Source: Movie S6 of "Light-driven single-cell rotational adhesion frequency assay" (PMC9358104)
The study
The authors hold single cells just above a ligand-coated, light-absorbing gold substrate with two lasers (785 nm to trap, 532 nm to heat the substrate). The heating drives fluid flow intended to turn the cell out of plane, so that contacts between cell surface and substrate can be studied under shear.

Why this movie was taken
It belongs to the experiments on chitin in the yeast cell wall and wheat germ agglutinin (WGA), a chitin-binding protein fixed on the substrate. The movie's caption does not name the species; the paper uses S. cerevisiae and C. albicans in this part. It is a single-panel optical microscope view, with no fluorescent marker mentioned for it. A small orange-yellow spot is visible in the frames; the paper does not identify it. A word printed at the top is the authors' label of the cell's state. The clock runs from 00:034 to 16:737, apparently seconds:milliseconds. Scale bar 5 µm.

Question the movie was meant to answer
How do the motion and orientation of a trapped yeast cell behave over time near a WGA-coated substrate?

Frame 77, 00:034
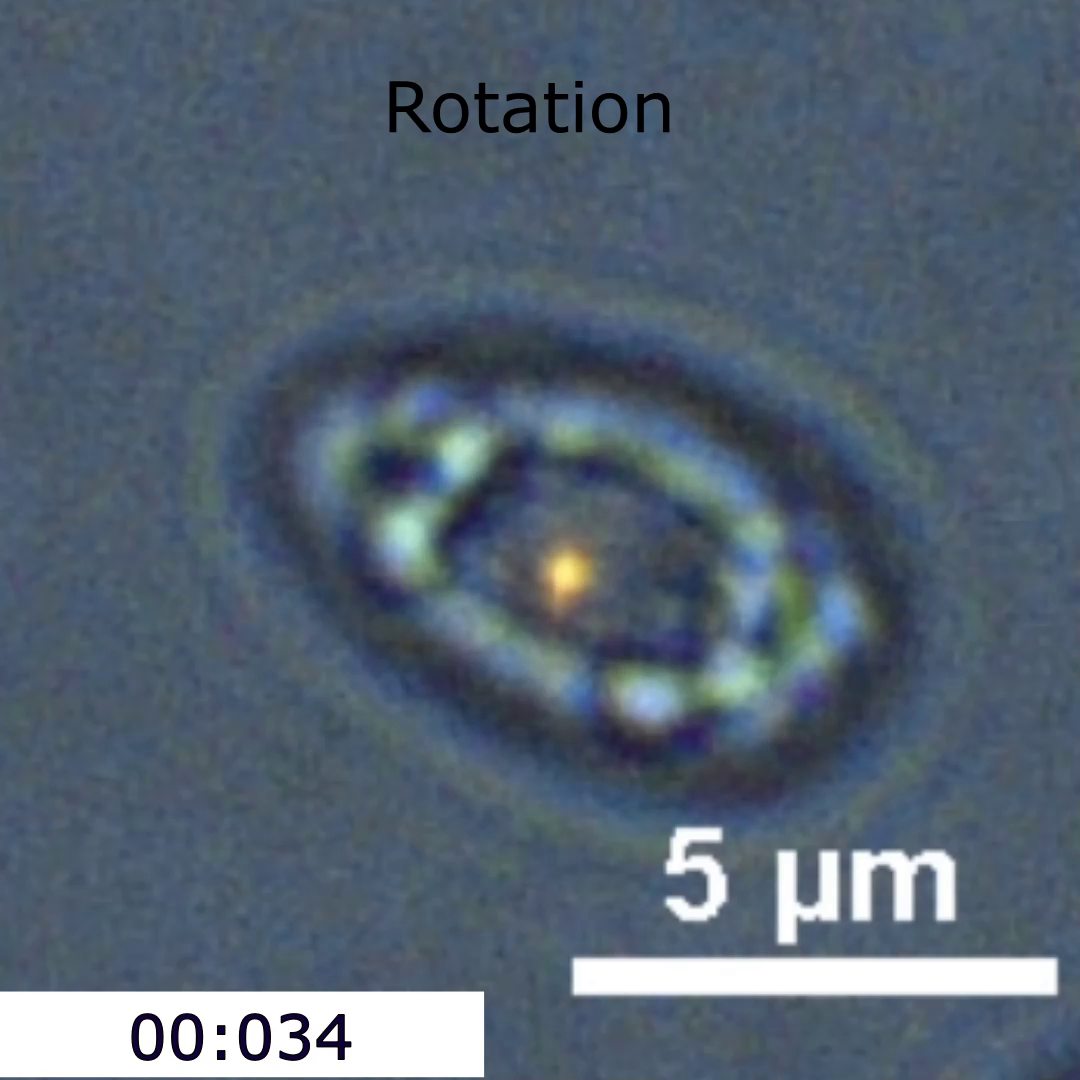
The system is a single yeast cell held just above a substrate carrying WGA, a lectin that binds the N-acetylglucosamine chains of chitin. The cell's stiff wall is mostly glucan and mannoprotein. In budding yeasts generally, chitin is a minor component, enriched at bud scars and the bud neck and partly masked elsewhere by outer mannoproteins, so where the wall touches could matter as much as whether it touches. Yeast has no motility of its own: any turning must come from laser-driven flow and optical forces, resisted by drag and by any WGA–chitin bonds. Out-of-plane turning would present successive wall patches to the lectin, and the test is whether bonds form and hold against the shear.

The cell now lies with its long axis largely in view, an oval about 7 to 8 µm by 4 to 5 µm with no obvious bud. Its smooth, rounded interior is probably the vacuole, with cytoplasm squeezed around it; the bright granules at both ends are perhaps lipid droplets, and could serve as markers of turning. The orange-yellow spot over the interior may be laser light rather than a cell structure. The authors label this state "Rotation", but one frame cannot show movement or exclude brief contact.

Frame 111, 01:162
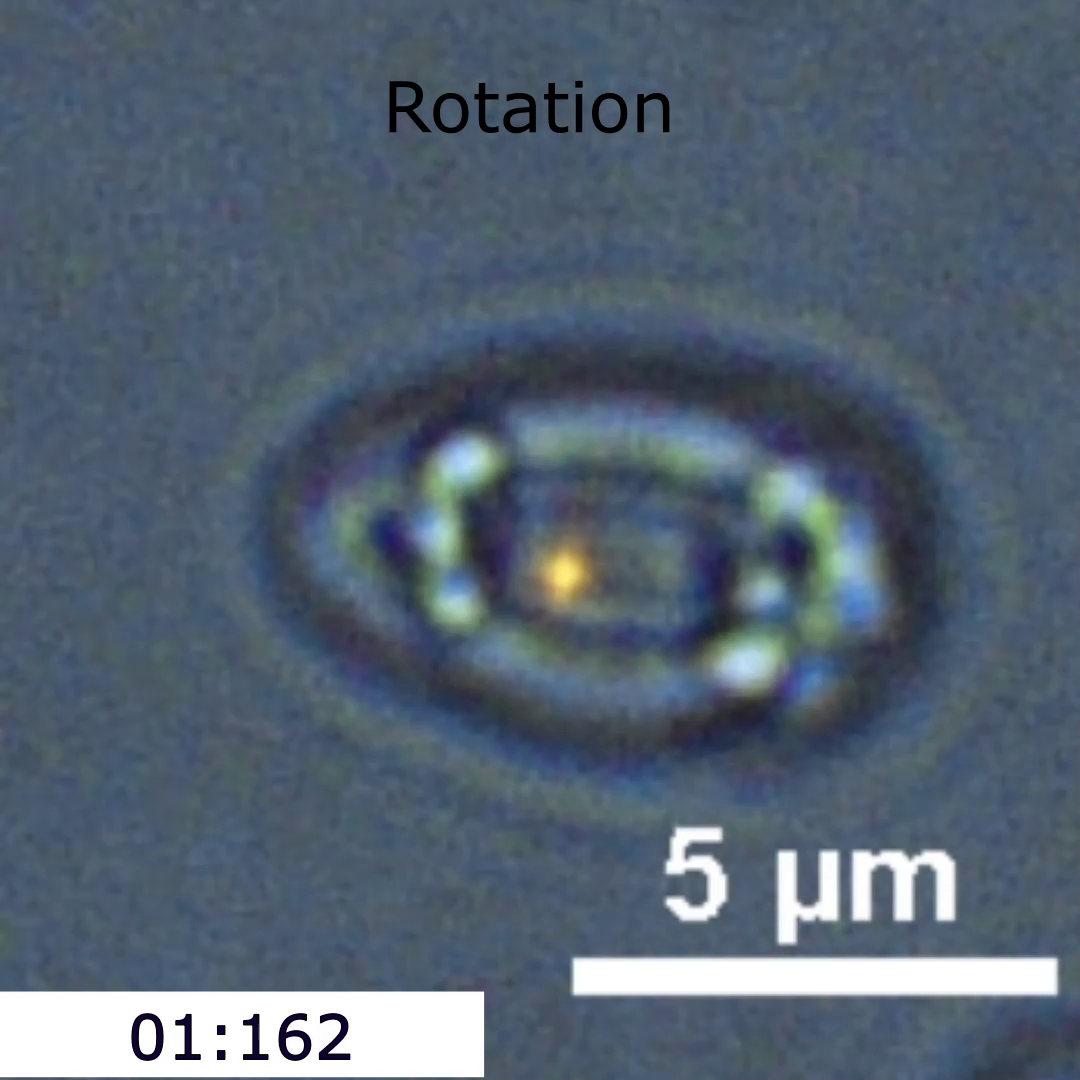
The cell is turning as a whole, probably rolling about its long axis while that axis swings about 20° in the image plane. Granules at both ends repeatedly change sides and brightness within about 0.2 s, and the vacuole's outline alternates between rounded and squarer, as if seen from successive sides. Yet the oval keeps nearly its full length, so the cell is not tumbling end over end. Granule drift or focus changes could contribute, but coordinated changes at both ends favour a roll. The in-plane swing is slower and uneven, probably reflecting uneven flow, optical torque or Brownian motion.

Such rolling would bring fresh strips of the cell's flanks past the WGA while largely sparing the poles. The turning continues, so no WGA–chitin bonds have visibly held the cell against shear; brief or weak contacts remain possible. The orange-yellow spot stays put as the cell moves around it, which strengthens the reading of laser light rather than an organelle.

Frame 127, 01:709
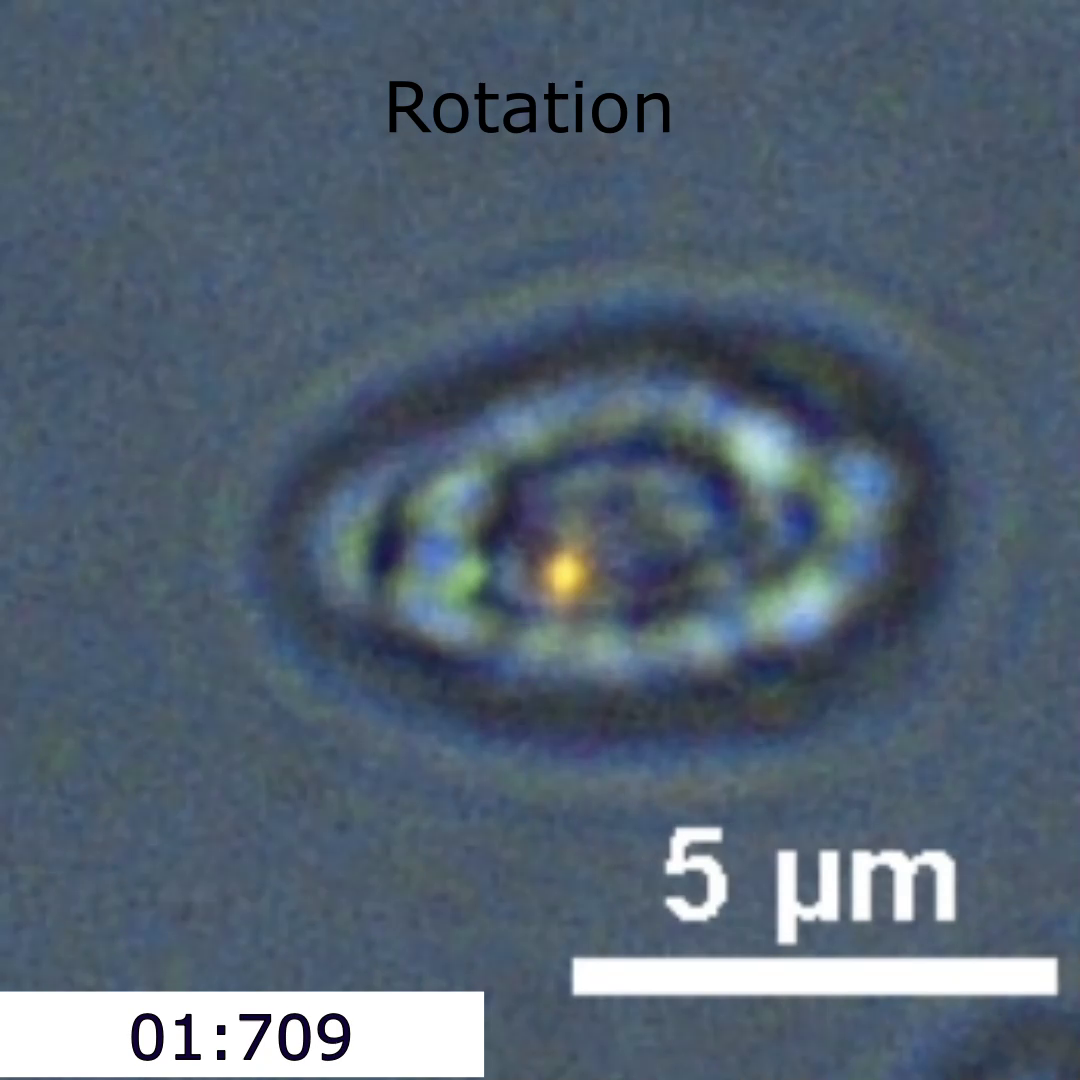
The cell completes its first full out-of-plane turn, rolling about its long axis: near 01:5 its granules and vacuole outline return to the arrangement seen at 00:034, and the same sequence of views starts again in the same order. One turn therefore takes about 1.5 s, roughly 240° per second, with no visible pause or reversal. That is close to the rate of about one turn per second reported for yeast driven by thermo-osmotic flow over a similar laser-heated gold substrate [PMC9882580]. The cell keeps its full length, about 7 µm, so it is not tumbling end over end.

Bright granules near opposite corners of the vacuole look steady until about 01:427 although the roll continues, probably because material at the flanks moves mainly in depth. By 01:709 the granules at both ends are rearranged and the vacuole looks rounder, as new sides of the cell come into view. Meanwhile the long axis drifts only about 6–10° in the image plane.

Each turn sweeps the whole flank of the wall past the WGA. No chitin bond has yet stopped it, although contacts too brief or weak to slow the roll would go unseen.

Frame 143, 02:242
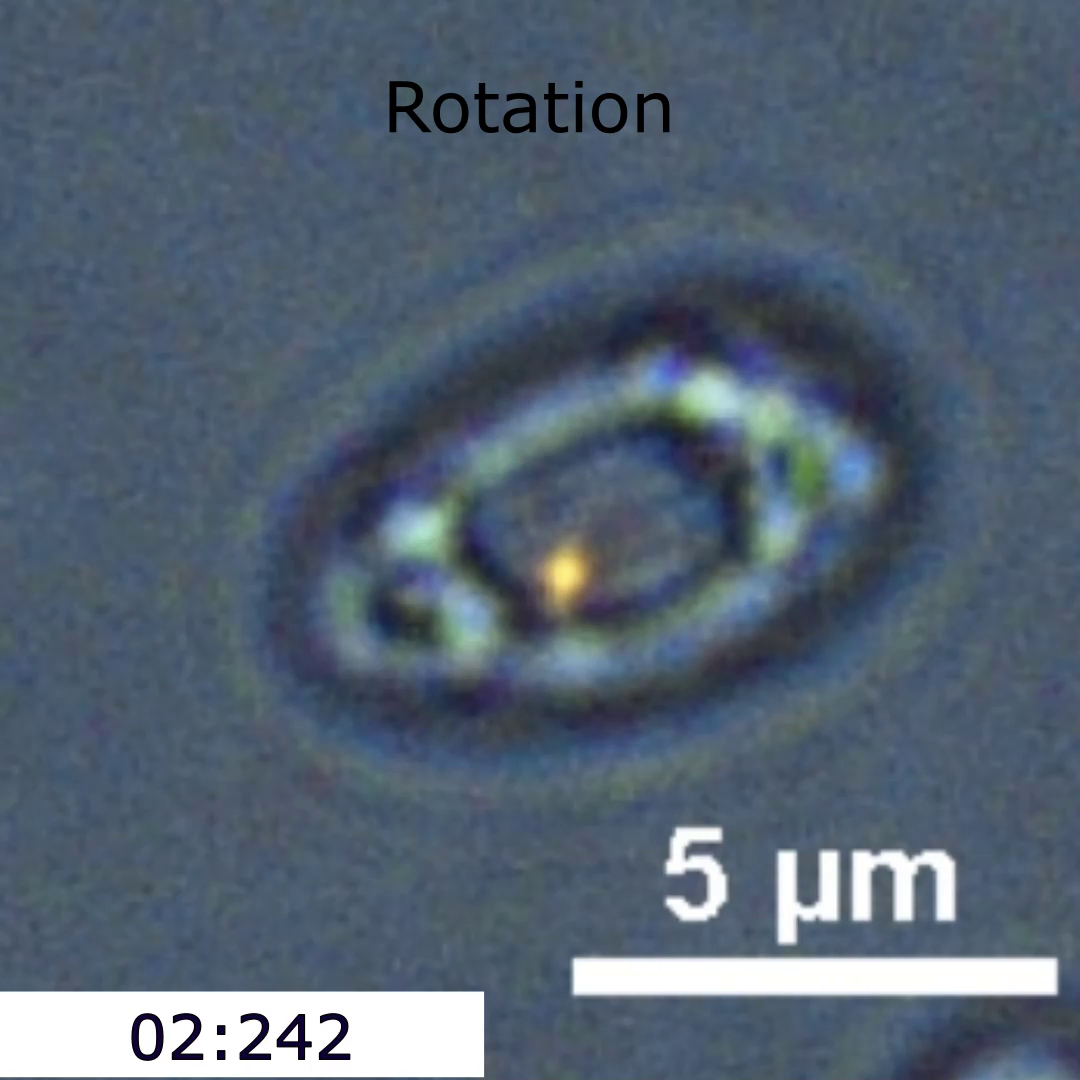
The cell goes on rolling about its long axis through roughly 130° in half a second, as fast as in its first turn. Its views follow the same order as those about 1.5 s earlier, so this is the same rotation continuing, still driven by flow and not slowed by any WGA–chitin bond. Its long axis also swings about 11–16° in the image plane, with its length almost unchanged.

The two ends seem to change at different moments, which a steady roll can produce when granules sit at different positions around the cell. At the end nearer the laser spot, three granules beside the vacuole stay recognisable from about 01:866 to 02:132. At the opposite end, one of two flanking granules fades by 01:975 and another appears against the vacuole by 02:069, as some pass out of focus and others come in.

The vacuole's profile becomes clearer and more angular by 02:242, because a different side of it now faces the viewer. The in-plane swing is much slower than the roll, so the two probably come from different torques.

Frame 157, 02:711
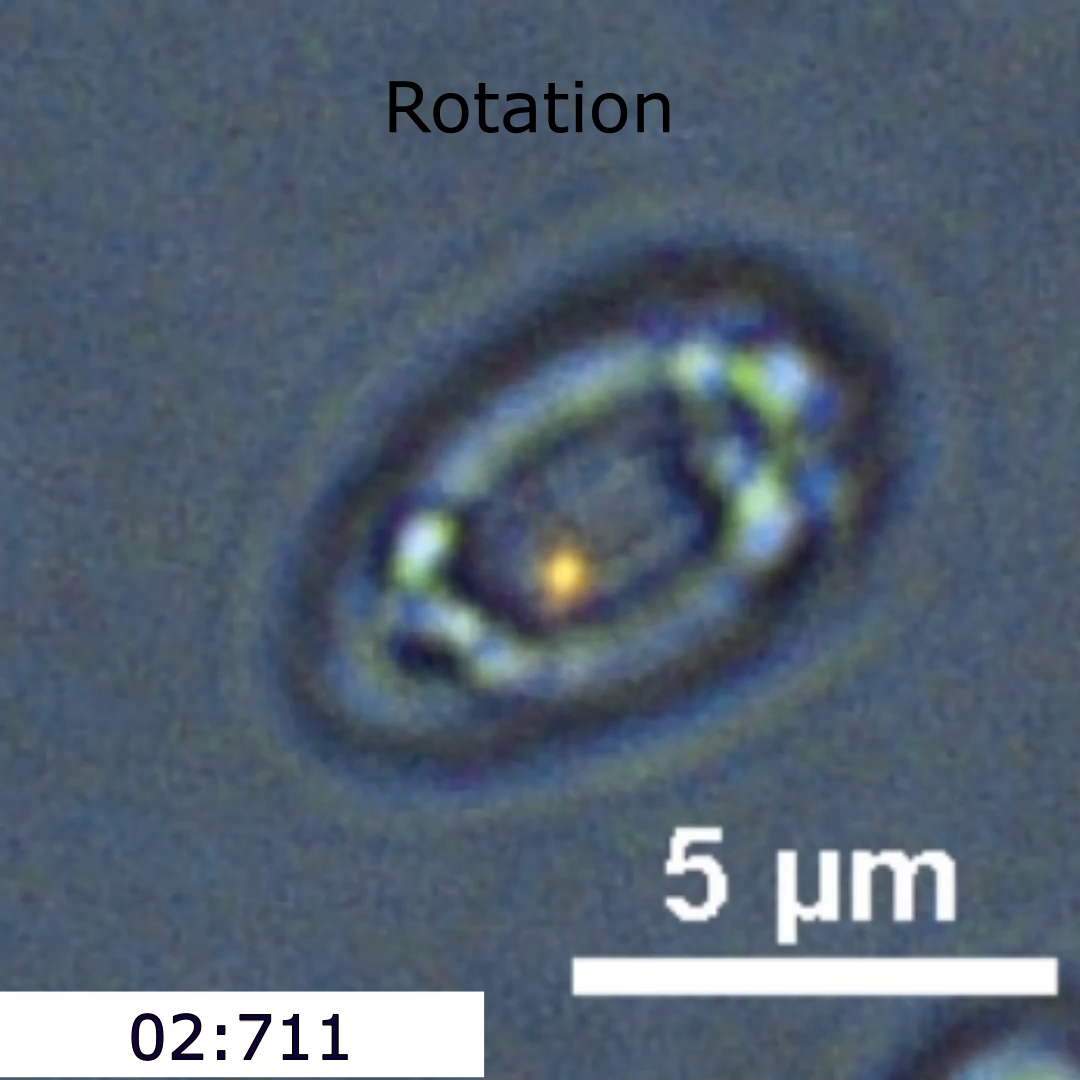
The cell rolls through about another 110° and at the same time swings faster in the image plane than before: its long axis turns some 15–20° in nearly half a second. WGA–chitin bonds are restraining neither motion. Flow near the heated substrate probably drives the roll, while the in-plane swing may come from uneven flow or optical torque.

The views again follow those of one turn earlier. A bright granule at the vacuole's corner farthest from the laser spot and another at the near end stay recognisable for a time, yet a small granule between them fades, reappears and shifts within about 0.1 s, and the near-end granules close up into a row along the vacuole. Such changes are expected when granules at different depths pass through focus as the cell turns. Because the same arrangements recur from turn to turn, random thermal jostling can contribute only slightly.

The granules therefore serve as markers of roll: they sit at fixed places in the cell and are carried round with it.

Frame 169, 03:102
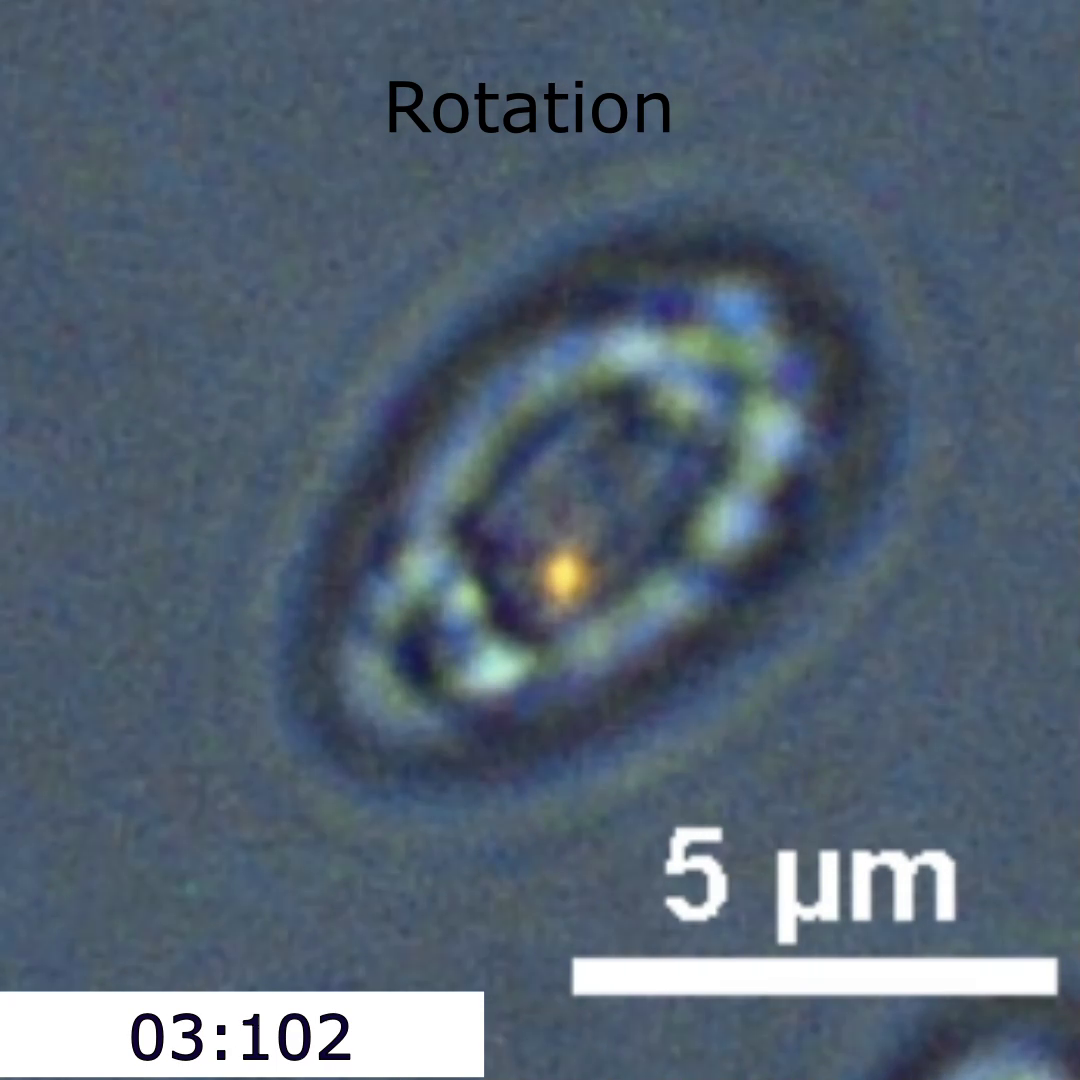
The cell finishes its second full roll: near 03:0 its granules and vacuole return to the views of about 01:5 and the start, again 1.5 s apart. A constant period over two turns means steady flow-driven rotation, with no WGA–chitin bond strong enough to delay it visibly. In this interval the cell rolls roughly 95°, whereas its long axis swings only about 6–7° in the image plane and keeps its length.

The granules show the turn directly. At the end nearer the laser spot, the granule on one flank fades while the one on the opposite flank brightens from about 02:773. At the far end, a granule becomes distinct beside the bright corner granule by 02:899. Features at both ends change together, as expected when neighbouring strips of wall and cytoplasm are carried past the WGA.

The corner granule also slips slightly toward mid-cell. Since such shifts recur with each turn, a roll axis slightly tilted from the long axis probably explains them better than movement within the cytoplasm.

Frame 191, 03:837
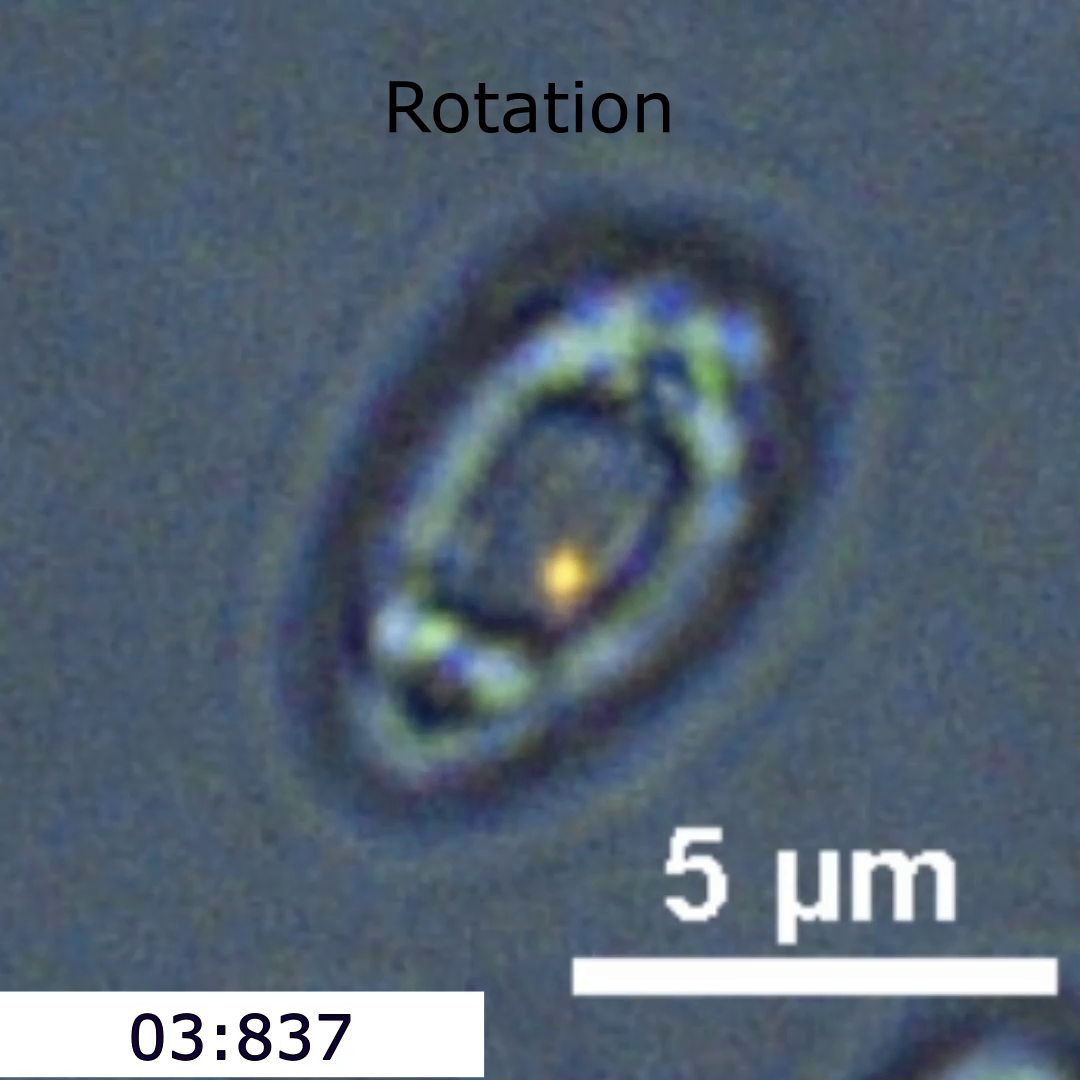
The cell rolls through about half a turn in 0.7 s, its third circuit, at an unchanged rate. Its long axis turns only about 7–13° in the image plane and its length stays nearly constant, so out-of-plane roll is by far the faster motion. WGA–chitin bonds have not yet stopped it.

The wall-side cytoplasm shows the turn. At the end farther from the laser spot, the two granules along one flank become one by 03:243, and that one fades by about 03:478, leaving a smooth band of cytoplasm. By 03:603 a cluster stands against the vacuole's end instead. Faint features over the vacuole at 03:243 are gone by 03:478, as material above or below it passes out of view.

At the opposite end, a granule beside the vacuole seems to stay on the same side from 03:337 to 03:712. It may be several similar granules passing in turn, or one lying close to the roll axis. The sequence repeats that of the two earlier turns, so free movement within the cytoplasm need not be invoked.

